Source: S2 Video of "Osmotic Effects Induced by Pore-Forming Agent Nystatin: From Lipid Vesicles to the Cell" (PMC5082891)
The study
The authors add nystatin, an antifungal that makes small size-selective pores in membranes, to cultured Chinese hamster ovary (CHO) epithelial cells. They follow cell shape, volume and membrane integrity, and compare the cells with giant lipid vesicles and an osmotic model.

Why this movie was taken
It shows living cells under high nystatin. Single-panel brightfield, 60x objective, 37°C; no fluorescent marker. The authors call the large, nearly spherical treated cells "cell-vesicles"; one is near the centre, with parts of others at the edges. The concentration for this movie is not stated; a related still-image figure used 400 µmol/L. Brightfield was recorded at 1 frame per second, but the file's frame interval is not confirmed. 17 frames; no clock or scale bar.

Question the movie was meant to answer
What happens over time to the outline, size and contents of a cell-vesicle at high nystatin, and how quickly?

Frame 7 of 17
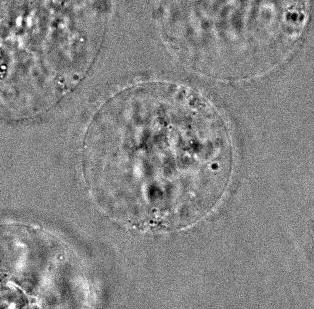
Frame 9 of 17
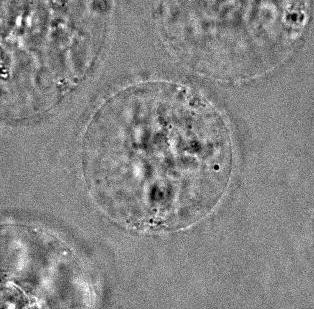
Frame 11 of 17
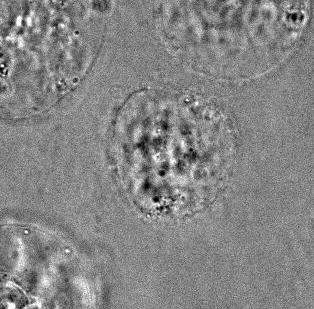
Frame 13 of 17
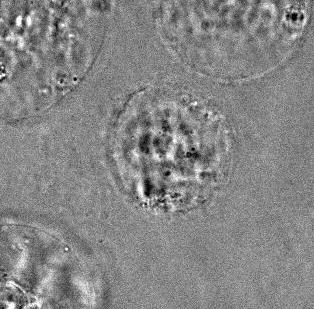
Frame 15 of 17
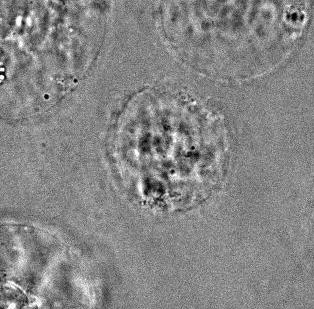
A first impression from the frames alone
Contents and membrane move in opposite directions at rupture, then the granule partly returns. Seen: between frames 10 and 11 the flank facing the left-hand neighbours retreats inward by roughly 16% of the old diameter. The flank beside the large granule stays put or lies very slightly outside its old position. In the same interval the dark granule above the rounded body shifts toward the retreating flank by roughly 8% of the old diameter (by-eye estimate), then moves part of the way back over frames 12-15. The dark patch on the left of the organelle mass hardly moves. Inference: a simple inward collapse would carry contents with the membrane. Countermovement fits a brief outflow toward a tear on or near that flank, dragging a loosely tethered granule that then recoils elastically. This would help locate the tear without a visible jet. Caveats: the granule looks larger in frame 11 and may be a different one, and the remnant may have tilted.

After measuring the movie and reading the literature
Lopsided cell collapse; granule recoil is not shown
When this one swollen, nystatin-treated cell bursts, one side collapses inward and the organelle mass turns slightly, but a granule that seemed to jump towards that side and spring back moves no more on its way back than such granules already jitter, so it does not show where the membrane tore.

Tear position, flow and tilt cannot be tested: there is no dye, z-stack or fast imaging for this rupture. What follows concerns one cell.

A swollen, nystatin-treated CHO cell bursts between frames 10 and 11. The first reader saw the left flank fall inward while a granule moved the other way and came partly back, and inferred outflow to a tear on that flank followed by elastic recoil.

The lopsided collapse is real. Neighbouring cells are still, while the left flank moves in about 25 px of a 150 px diameter and the right flank hardly moves. Seven matched patches of the organelle mass fit a shift of (-2.6, +5.0) px and a 6.5 degree turn. So the contents do move slightly left against the flank, but more downward. An eighth patch, at the rounded body, agrees with this fit in x but not in y.

The recoil is not shown. The spot lies 12 px further left in frame 11; the turn accounts for about half of that. Its identity is unresolved: it is larger than the small granule was, which had already faded in frames 6-9. The first step back, 3.5 px, lies within the granule's earlier jitter. In frames 14-15 two spots are present; in frames 16-17 the spot is at x = 166 again. One hopping granule remains possible, because the left spot fades when the right one appears, but neither reading gives a sustained return. The bulk does relax right by up to 2 px on one side.

The tear site is not supported. The retreating flank has a rim well above background. I had suspected a gap at the top, but its rim signal also exceeds the background control, so that idea is not established either.

In the companion movie, one of two ruptures shows a clear surge and partial return: 27 px up and right, 9 px back. In the other the contents travel with the retreating flank and keep going. That makes a clear return in one of three ruptures, with inward pushing or tumbling as untested alternatives.

The source paper reports collapse, leakage and resealing, and Fig 2 shows the companion cell's displaced body without comment. It also reports that actin had collapsed except for altered remains at the attached base, which gives an elastic tether little support elsewhere. Expulsion of contents through a brief opening is known in lipid vesicles. I rate the recoil as jitter or mistaken identity on top of an ordinary lopsided collapse.

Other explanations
1. Outflow to a tear on the retreating flank, then elastic recoil (first reader), about 10%. For: weak leftward bulk shift, 1-2 px later relaxation, unexplained part of the jump, surge and return in 1 of 2 S1 ruptures. Against: in frames 11-17 the retreating flank mostly carries a clear dark rim (-14 to -29 at 160-240 degrees, against background extremes of -6.2 in frame 11 and -3.6 in the 13-17 mean); the bulk moved more downward than leftward; no one-sided jet; no return in the second S1 rupture. A tear that resealed within one frame, or lies out of focus, is not excluded.
2. Tear at the top, about 8%. For: the dark rim stops abruptly near 250 degrees and is weakest at 260-300 (-7 to -10). Against, from the added control: that signal still exceeds the background null, though organelle texture may contribute, and the right side is about as weak; a gap is therefore not established.
3. Tilt or settling in z as the main cause, about 20%. For: rim contrast reverses and texture sharpens at rupture, spots change size. Against: patches keep correlations of 0.7-0.8 under an in-plane turn.
4. Stage drift or splice: about 2%, static neighbours.

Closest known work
Nearest opened: PMC13062984 (passages). Laser-heated lipid vesicles discharge magnetic beads through a transient fissure lasting about 67 ms, then reseal smaller. Same: contents leave through a brief opening. Different: lipid vesicles, opening seen, no recoil in the passages read.
PMC5082891 (source; text sections and figures): same movies, collapse and leakage reported, displacement visible in Fig 2 without comment.
PMC8188222 (opened, passages): charged lipid vesicles burst by pore expansion within a few hundred ms and may partly reclose. No cells or organelle tracking.
PMC12464136 (opened, passages): nystatin rupture times of nested vesicles; no displacement analysis seen.
PMC4197780 (search result only): swell-burst cycles.
Left as new: for the main movie, nothing beyond a measured lopsided collapse and 6.5 degree turn in one cell; for S1, an uncommented contents surge with partial return in one cell. Searches 14, 15, 17-20, 25, 26 found no paper on organelle recoil at osmotic rupture, but they cover titles and abstracts only.

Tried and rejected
Wide-search patch matching gave false far matches; seven distinct patches were kept, so the bulk fit rests on selected patches. An eighth, at the rounded body, gave (-5.6, -5.2) in a small-window match, against a predicted (-7.8, +3.4): it agrees in x and not in y, so the solid-body fit is not shown to hold there. Texture-threshold outlines were unreliable because of the halo. Circle fits of S1 frames 11-12 jumped between rims and were dropped; frames 8-10 (radius 67) and 14-19 (57) were kept. Gaussian fits in frames 11, 16 and 17 blended with texture. My earlier rim-gap argument for a tear at the top failed its background control and is withdrawn as evidence. The fast rupture in Fig 2 was judged by eye only.

